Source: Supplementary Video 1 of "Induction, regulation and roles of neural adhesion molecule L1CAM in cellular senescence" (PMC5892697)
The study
The authors compare surface proteins of proliferating and senescent human cells in culture, study how one of them, L1CAM, is regulated, and test its part in cell migration and adhesion.

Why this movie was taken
It is the wound healing assay of proliferating (young) BJ cells, normal human diploid fibroblasts; a companion movie shows replicatively senescent BJ cells. A confluent monolayer was scratched with a 10 µl micropipette tip, the medium was replaced to remove floating cells, and the scratched area was followed by time-lapse on a Leica DMI6000 microscope. Single greyscale panel, apparently transmitted light; no fluorescent marker is described for this movie. No L1CAM knockdown or sorting is mentioned for it. The methods say such recordings lasted 32 to 48 h; the exact length and frame interval of this file are not stated. It has 49 frames, with no printed clock or scale bar.

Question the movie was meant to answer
How do proliferating fibroblasts behave around a scratch, and how much of the cell-free area do they cover over time, for comparison with senescent fibroblasts?

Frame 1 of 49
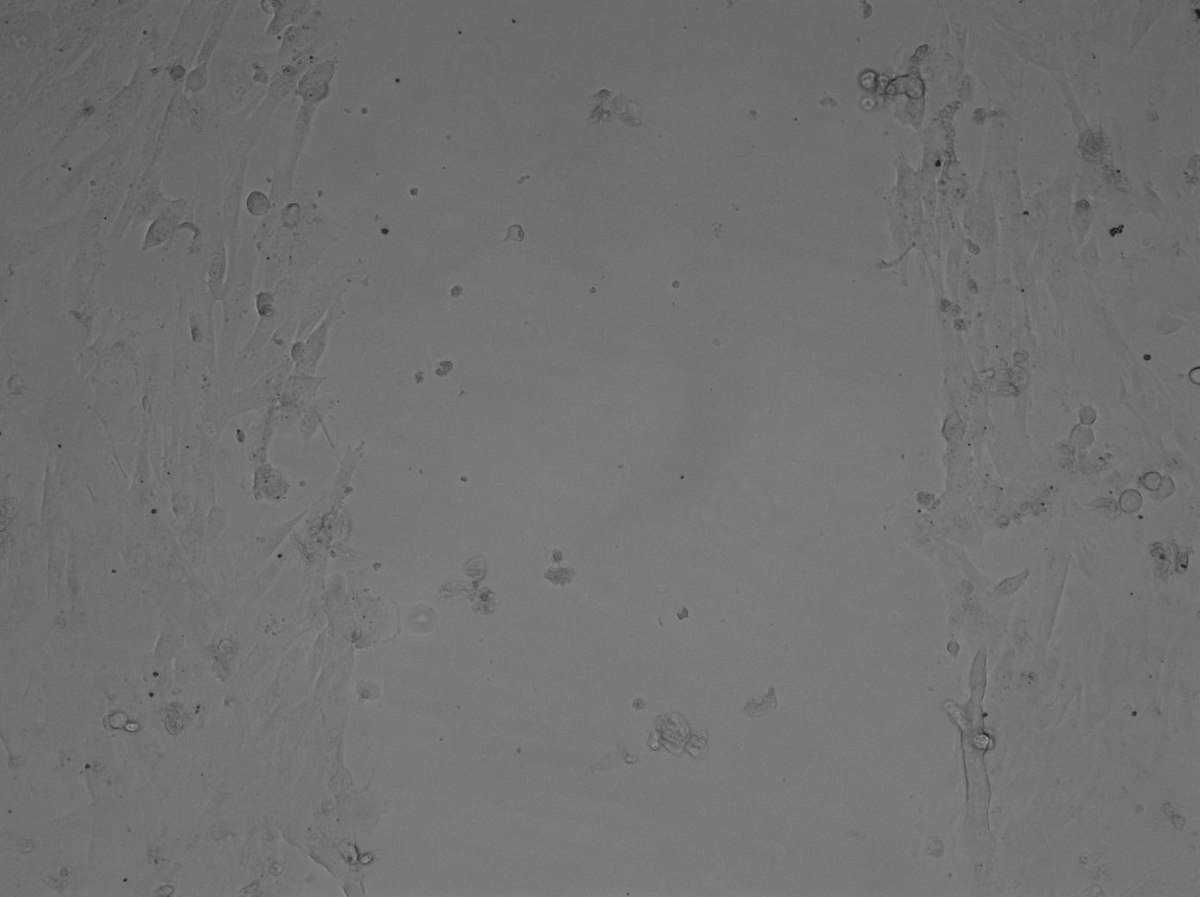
BJ fibroblasts are connective-tissue cells that, when confluent, lie as long, thin spindles in roughly parallel streams, each anchored to the dish through integrin-based adhesions and only loosely joined to its neighbours. In other fibroblast cultures, losing neighbours on one side releases the contact inhibition of locomotion: Rac- and Arp2/3-driven actin pushes a lamellipodium into the free space, new adhesions grip the substrate, and myosin pulls the rear along. Fibroblasts usually do this as individuals rather than as the cohesive sheet an epithelium makes. The assay asks how fast young cells fill the gap; division could add cells, so closure is not a pure measure of motility.

Here the system has just been wounded and has barely begun to respond. The scratch has cleared a lane about half the field wide, holding only scattered fragments and rounded clumps, probably torn-off or dying cells that survived the medium change. Both margins are still fairly straight, and most spindles run along the wound rather than into it. Round, blister-like bodies and shrivelled cells along the margins suggest mechanical damage, while flat, spread cells behind them look intact. A few short processes reach into the lane, but one frame cannot tell new protrusions from torn remnants.

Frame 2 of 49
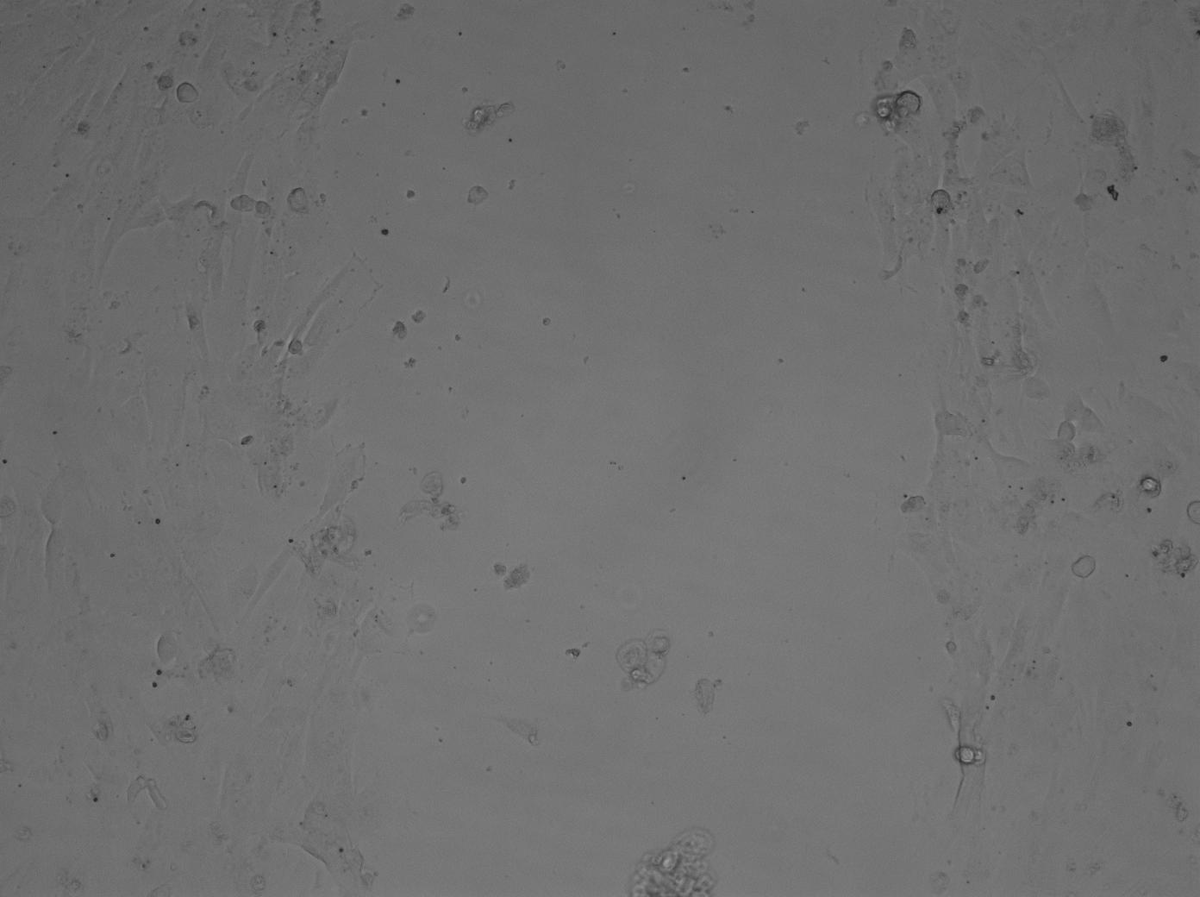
The wound-edge fibroblasts seem to be recovering their shape before they begin to advance. The cell-free lane is about as wide as before, but several damaged margin cells look flatter. The thick, strongly outlined cell low on one margin has thinned to a faint spindle with a round body still on it, and a shrivelled cell on the upper opposite margin now has a broad, straight edge. This is probably re-spreading: cells that the tip had pulled loose rebuild integrin adhesions and actin tension, which must precede traction. Loss of loose, dying material from on top of them could add to the effect.

Along one margin, a few spindles point slender tips obliquely into the lane, perhaps the first polarised protrusions. The hooked process opposite has bent without extending, so it may be a torn remnant. Clumps in the lane have shifted, and a large new one has arrived, as expected of unattached debris carried by the medium rather than crawling cells.

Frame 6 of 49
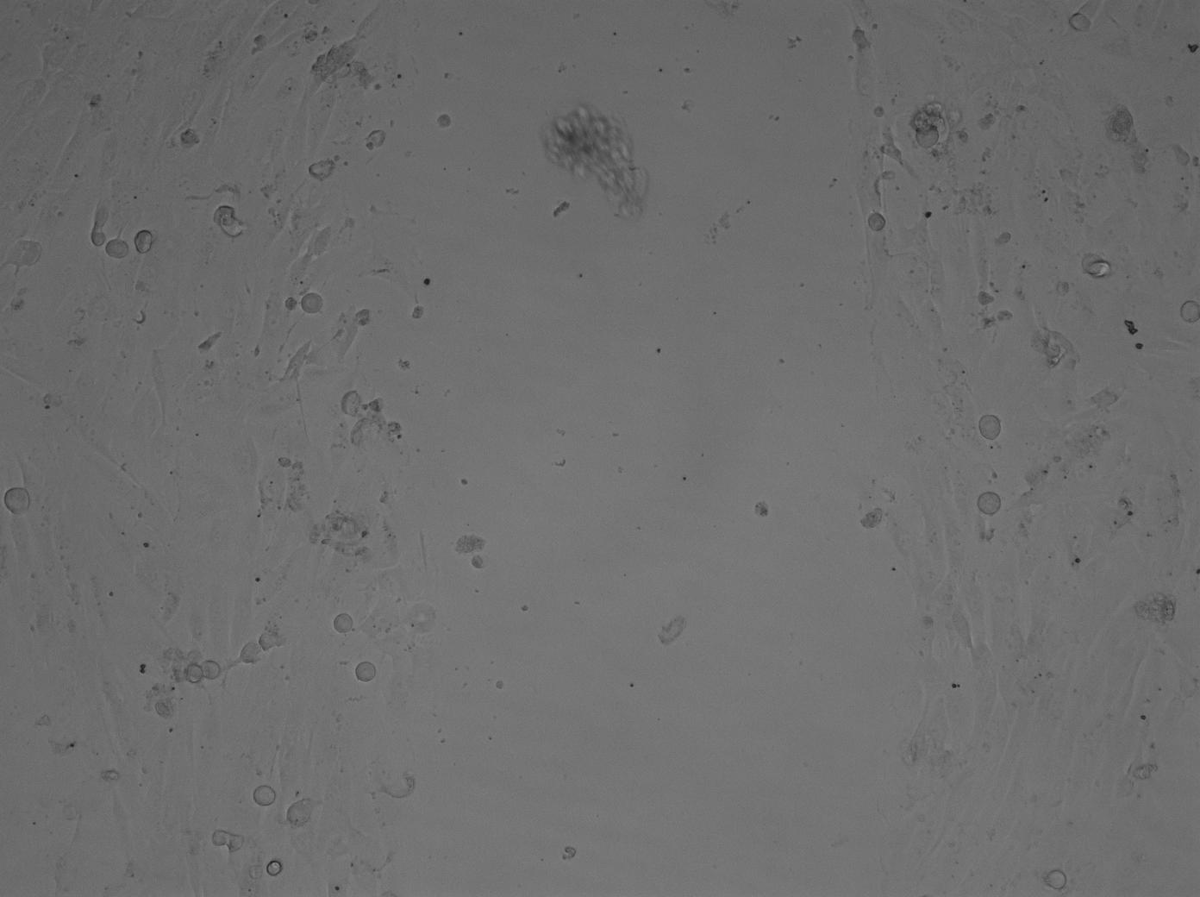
The wound-edge fibroblasts have moved from recovery to early advance: both margins now sit slightly inside their former line, so the lane has narrowed a little while its centre stays free of attached cells. On the margin where slender tips pointed obliquely into the lane, faint, flattened cells now spread beyond the older edge, and one has a broad, thin front with fine points. This suggests Rac- and Arp2/3-driven lamellipodia gaining adhesion. Just behind, a spindle with a compact body keeps a long, straight process behind it, probably a rear still anchored while myosin tension builds. On the opposite margin, cells extend mainly along the wound, so alignment with neighbours still limits inward movement.

More smooth, round bodies now lie over the cell layers. Some could be mitotic, but several appear or shift between frames and none visibly divides, so loose, settled cells are more likely. The large clump has drifted far up the lane, supporting the view that it is unattached.

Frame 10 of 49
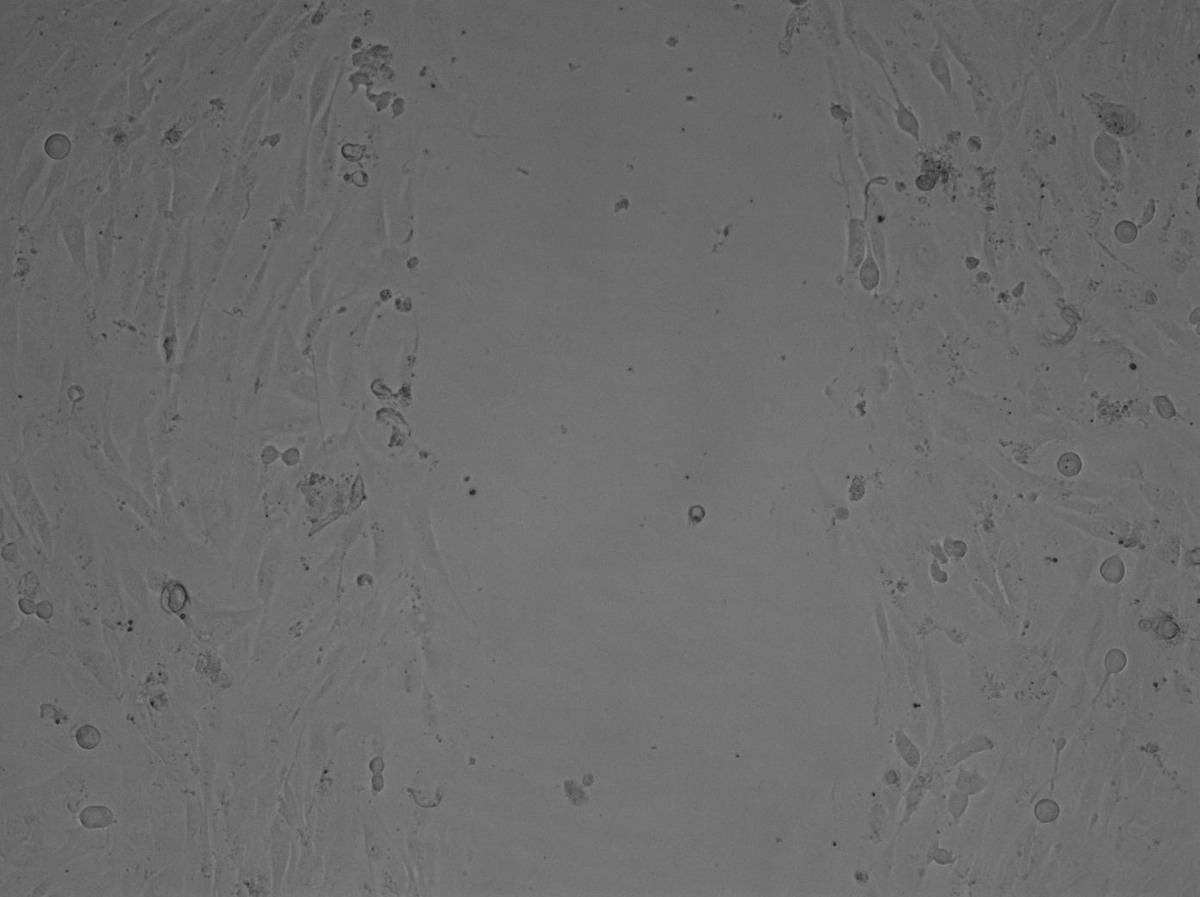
The fibroblasts keep advancing from both margins, stretching along the wound while sliding inward, so the lane loses about another sixth of its width over these four intervals, though no cell has crossed it. Low on one margin, a spindle sends a long, tapered tip obliquely into the lane. On the opposite margin, thin cells beside the hooked process lengthen along the edge; by the end, one has a compact, teardrop-shaped body with a drawn-out tail. Myosin-driven contraction with weakened adhesion could produce this, though rounding before division or damage remain possible. The hook persists without growing, which fits a remnant better than an active protrusion.

Behind that margin, two round bodies now carry fine tails like retraction fibres, so I would revise the earlier note: some smooth spheres are probably attached cells rounding up. Behind the other margin one goes further: over the last two frames a smooth sphere becomes two small bodies joined by a thin strand in nearly the same place, as expected of daughters still held by a cytokinetic bridge. Division has therefore probably begun in the layer while the edges crawl. The parallel spindles look clearer throughout, but sharper focus could explain this without further spreading.

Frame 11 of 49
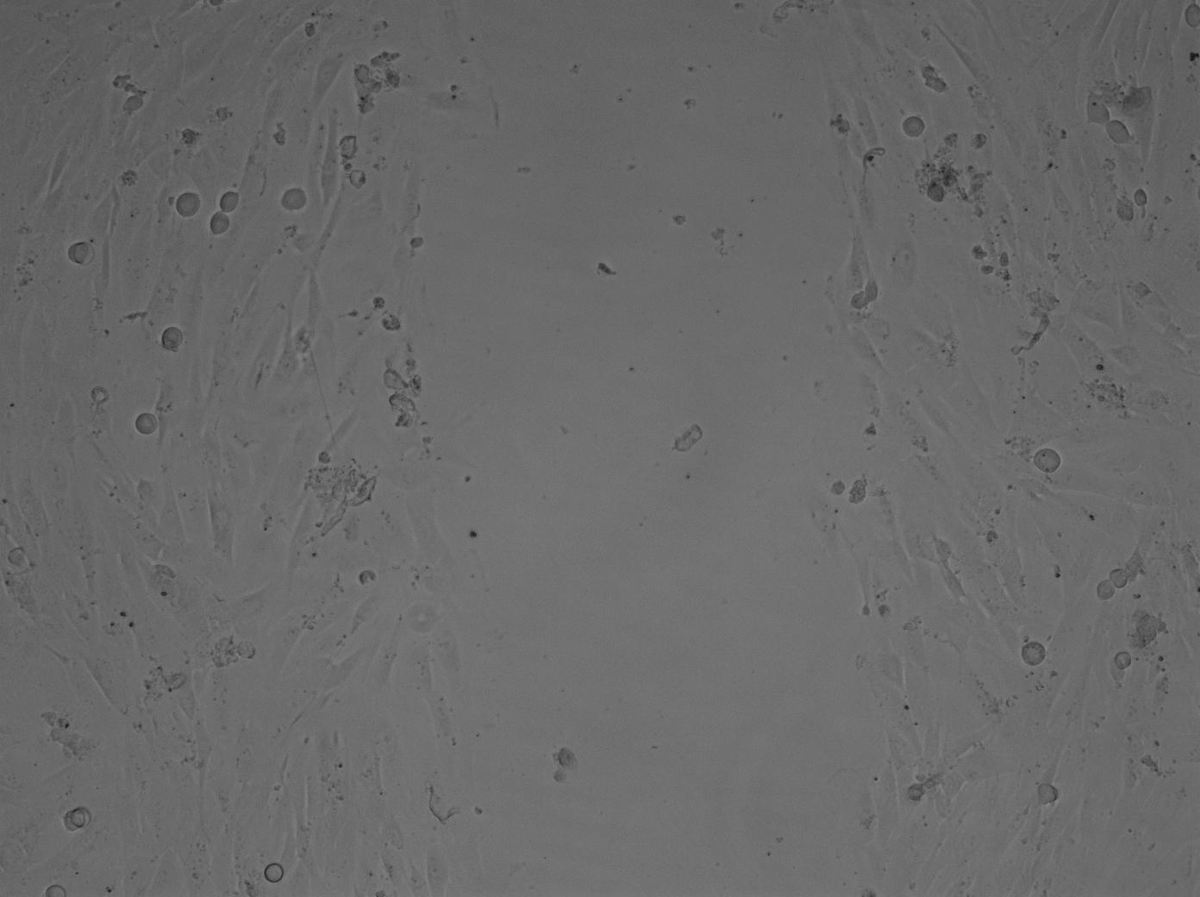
Division is now contributing at several places alongside crawling. The two bodies joined by a strand in the last frame are gone, with flat cells in their place, as if daughters had re-spread within one interval. The teardrop-shaped cell beside the hooked process has become two touching lobes in the same place, as expected if a rounded cell were completing cytokinesis, though a folded or damaged cell remains possible. Elsewhere in the layers, paired smooth bodies have appeared where none lay before, while other pairs and small clusters are gone, some replaced by flat spindles. So more of the smooth spheres than I first thought are probably mitotic rather than loose cells, although drift between such widely spaced frames prevents matching each one. One sphere persists almost in place, so not all need be dividing.

On the margin with the earlier oblique tips, an upper fibroblast now spreads a flat body to a curved front inside the lane, probably a lamellipodium. The gap narrows little in this single interval, so any new cells have not yet sped closure.

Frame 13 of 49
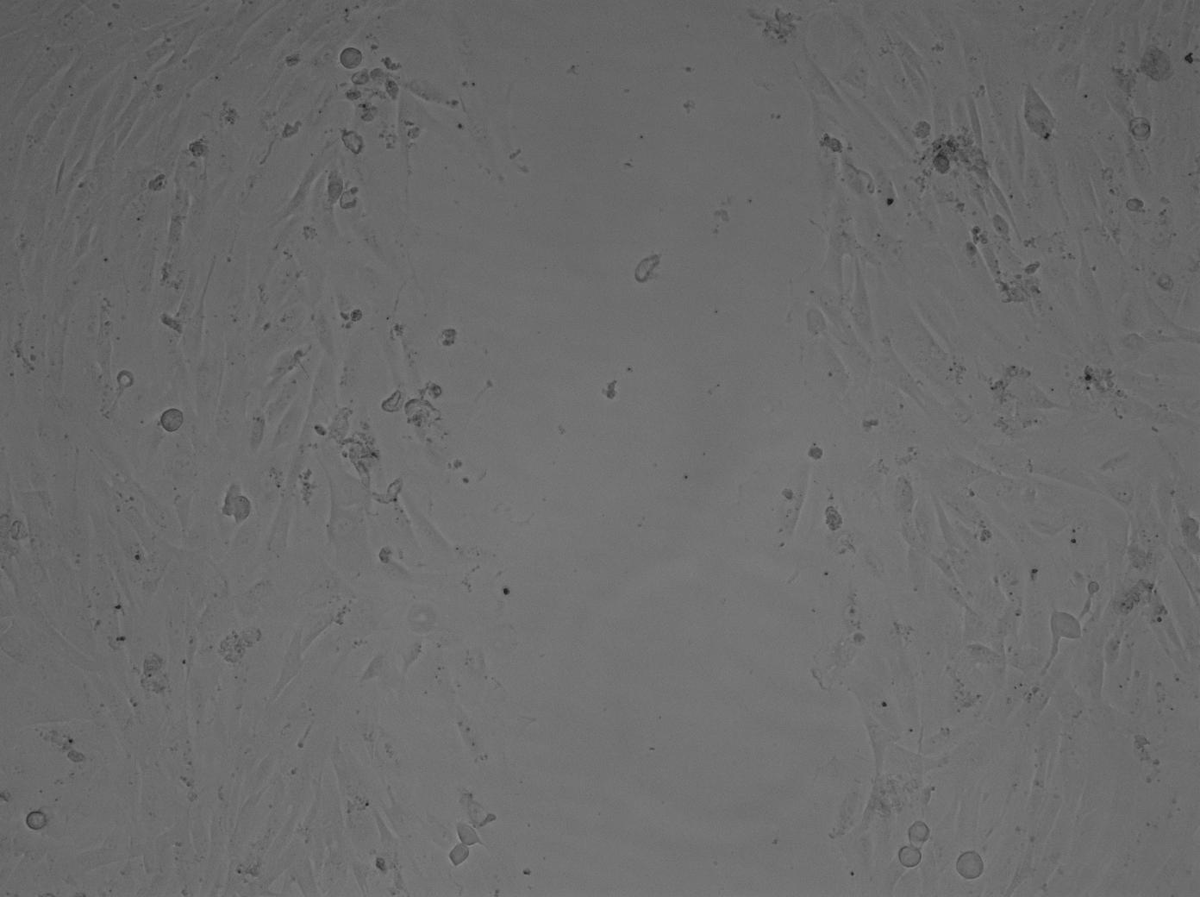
The young fibroblasts are now dividing in clear sequence, which firms up the mitosis reading. Deep in the layer behind the hooked process, a smooth sphere becomes two touching bodies in the same place, then disappears among flat cells. That fits rounding, cytokinesis, then daughters rebuilding adhesions and re-spreading. Nearer the debris on the same side, another sphere, caught in the middle frame only, shows a thin dark band straight across its centre. That is how chromosomes lined up on a metaphase plate look in unlabelled cells, so this one is very probably in mitosis; by the next frame a small spindle with a visible nucleus lies close by. If the file covers the stated 32 to 48 h, frames are roughly 40 to 60 min apart, a plausible pace for mitosis. The two-lobed margin cell has likewise given way to slender spindles lying side by side, probably its daughters. New paired bodies lie at both lower margins, so some division may add cells right at the edge.

Crawling continues too: both margins edge inward, and midway down the margin with the hook, a tapered spindle stands ahead of its neighbours, suggesting a polarised individual rather than a sheet. The hook has changed shape and now borders a flattened body, so it may belong to a live cell rather than being a remnant. The lane is still open.

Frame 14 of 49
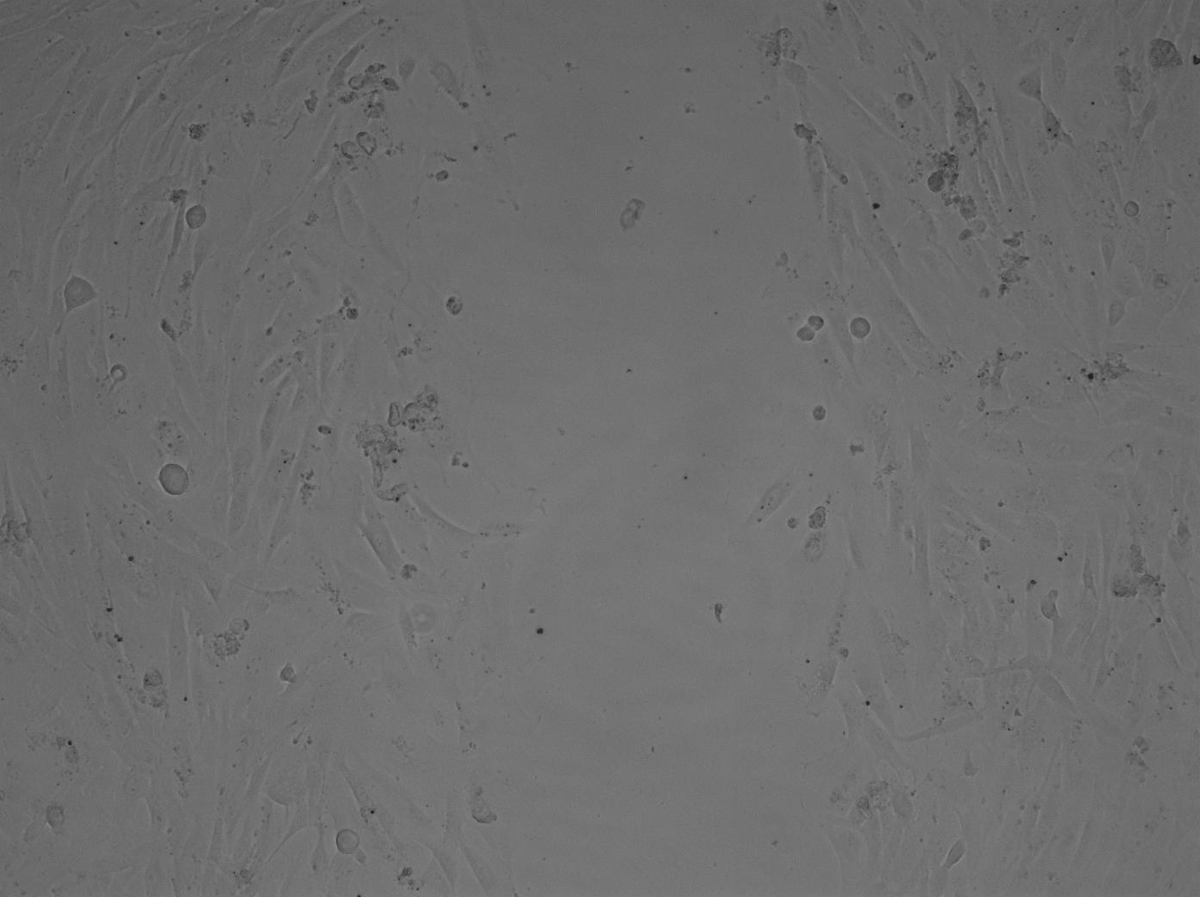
The fibroblasts are now leaving the edge as individuals while others round up or divide beside it. Midway down the margin with the hook, the tapered spindle has moved farther into the lane and turned its long axis obliquely, with bare substrate now separating it from its neighbours. Opposite, a fibroblast stretches a long, curved process into the lane, ending in a thin, spread tip. This is probably an actin-driven front gripping the dish before myosin brings the body forward.

Higher on the hook margin, a touching pair and a smooth sphere sit where flat cells lay, suggesting one recent division and one cell rounding for mitosis, although settled floating cells could look similar. The paired bodies at both lower margins are gone and spindles lie nearby, consistent with daughters re-spreading. Rounding and re-spreading within single frames make mitosis quick compared with crawling. The lane remains open, so these young cells add recruits while their advance is still led by scattered pioneers.

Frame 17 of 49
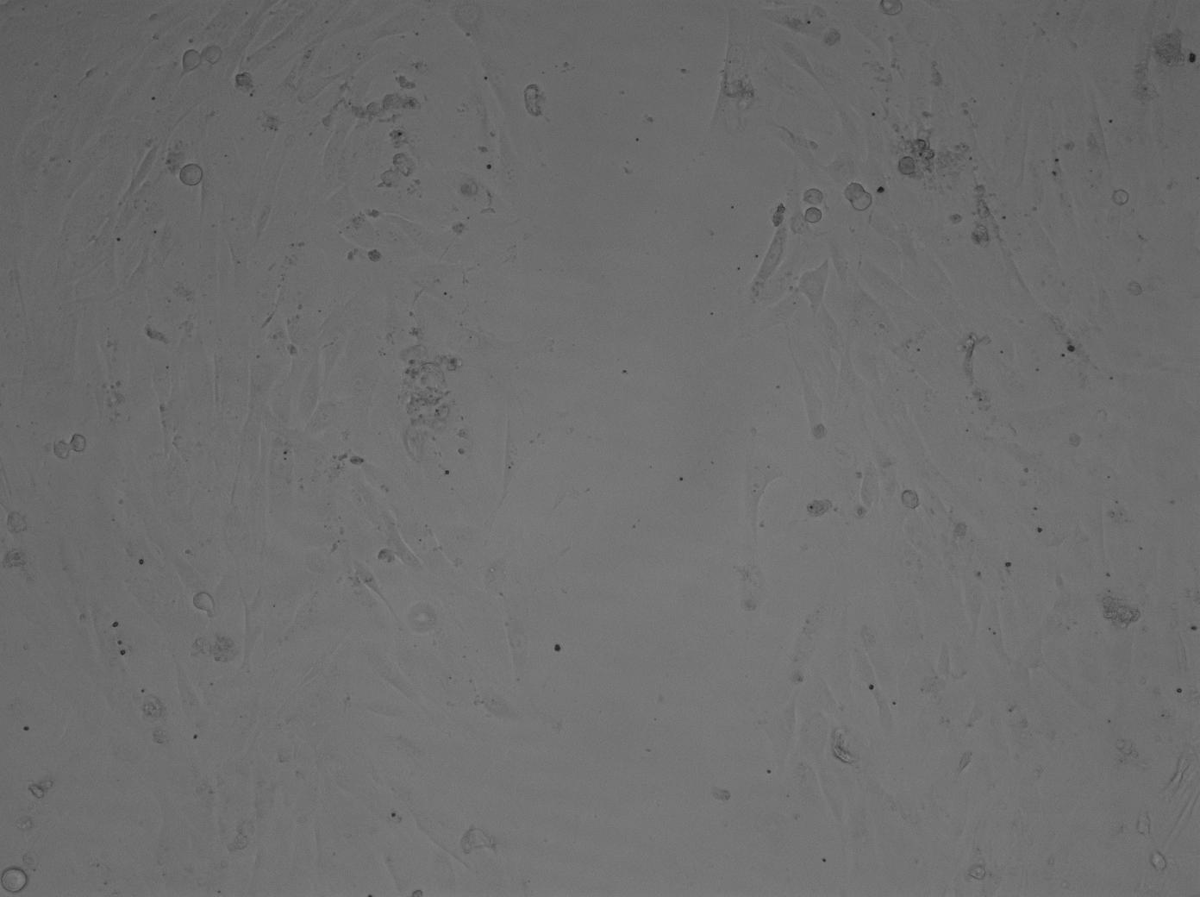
Both margins keep advancing and dividing, so the lane narrows clearly but no fibroblast bridges it. On the upper hook margin, the touching pair and nearby sphere are replaced by flat spindles within one frame. A new sphere then forms closer to the lane and becomes two bodies in place. That is probably rounding and cytokinesis, this time in a cell right at the front.

Just below, a fibroblast spreads a broad front, then narrows into a compact spindle angled into the lane, as expected if protrusion alternates with myosin-driven contraction. The isolated pioneer flattens into a thin, pointed shape and gains little ground, so leading does not mean steady progress. At the top of this margin, a broad, flat cell now reaches inward.

Opposite, the long curved process disappears as a sphere appears near its base, so its cell may have withdrawn it, perhaps to round up. Thin spindles nonetheless occupy substrate farther in, so the edge advances by turnover of leaders.

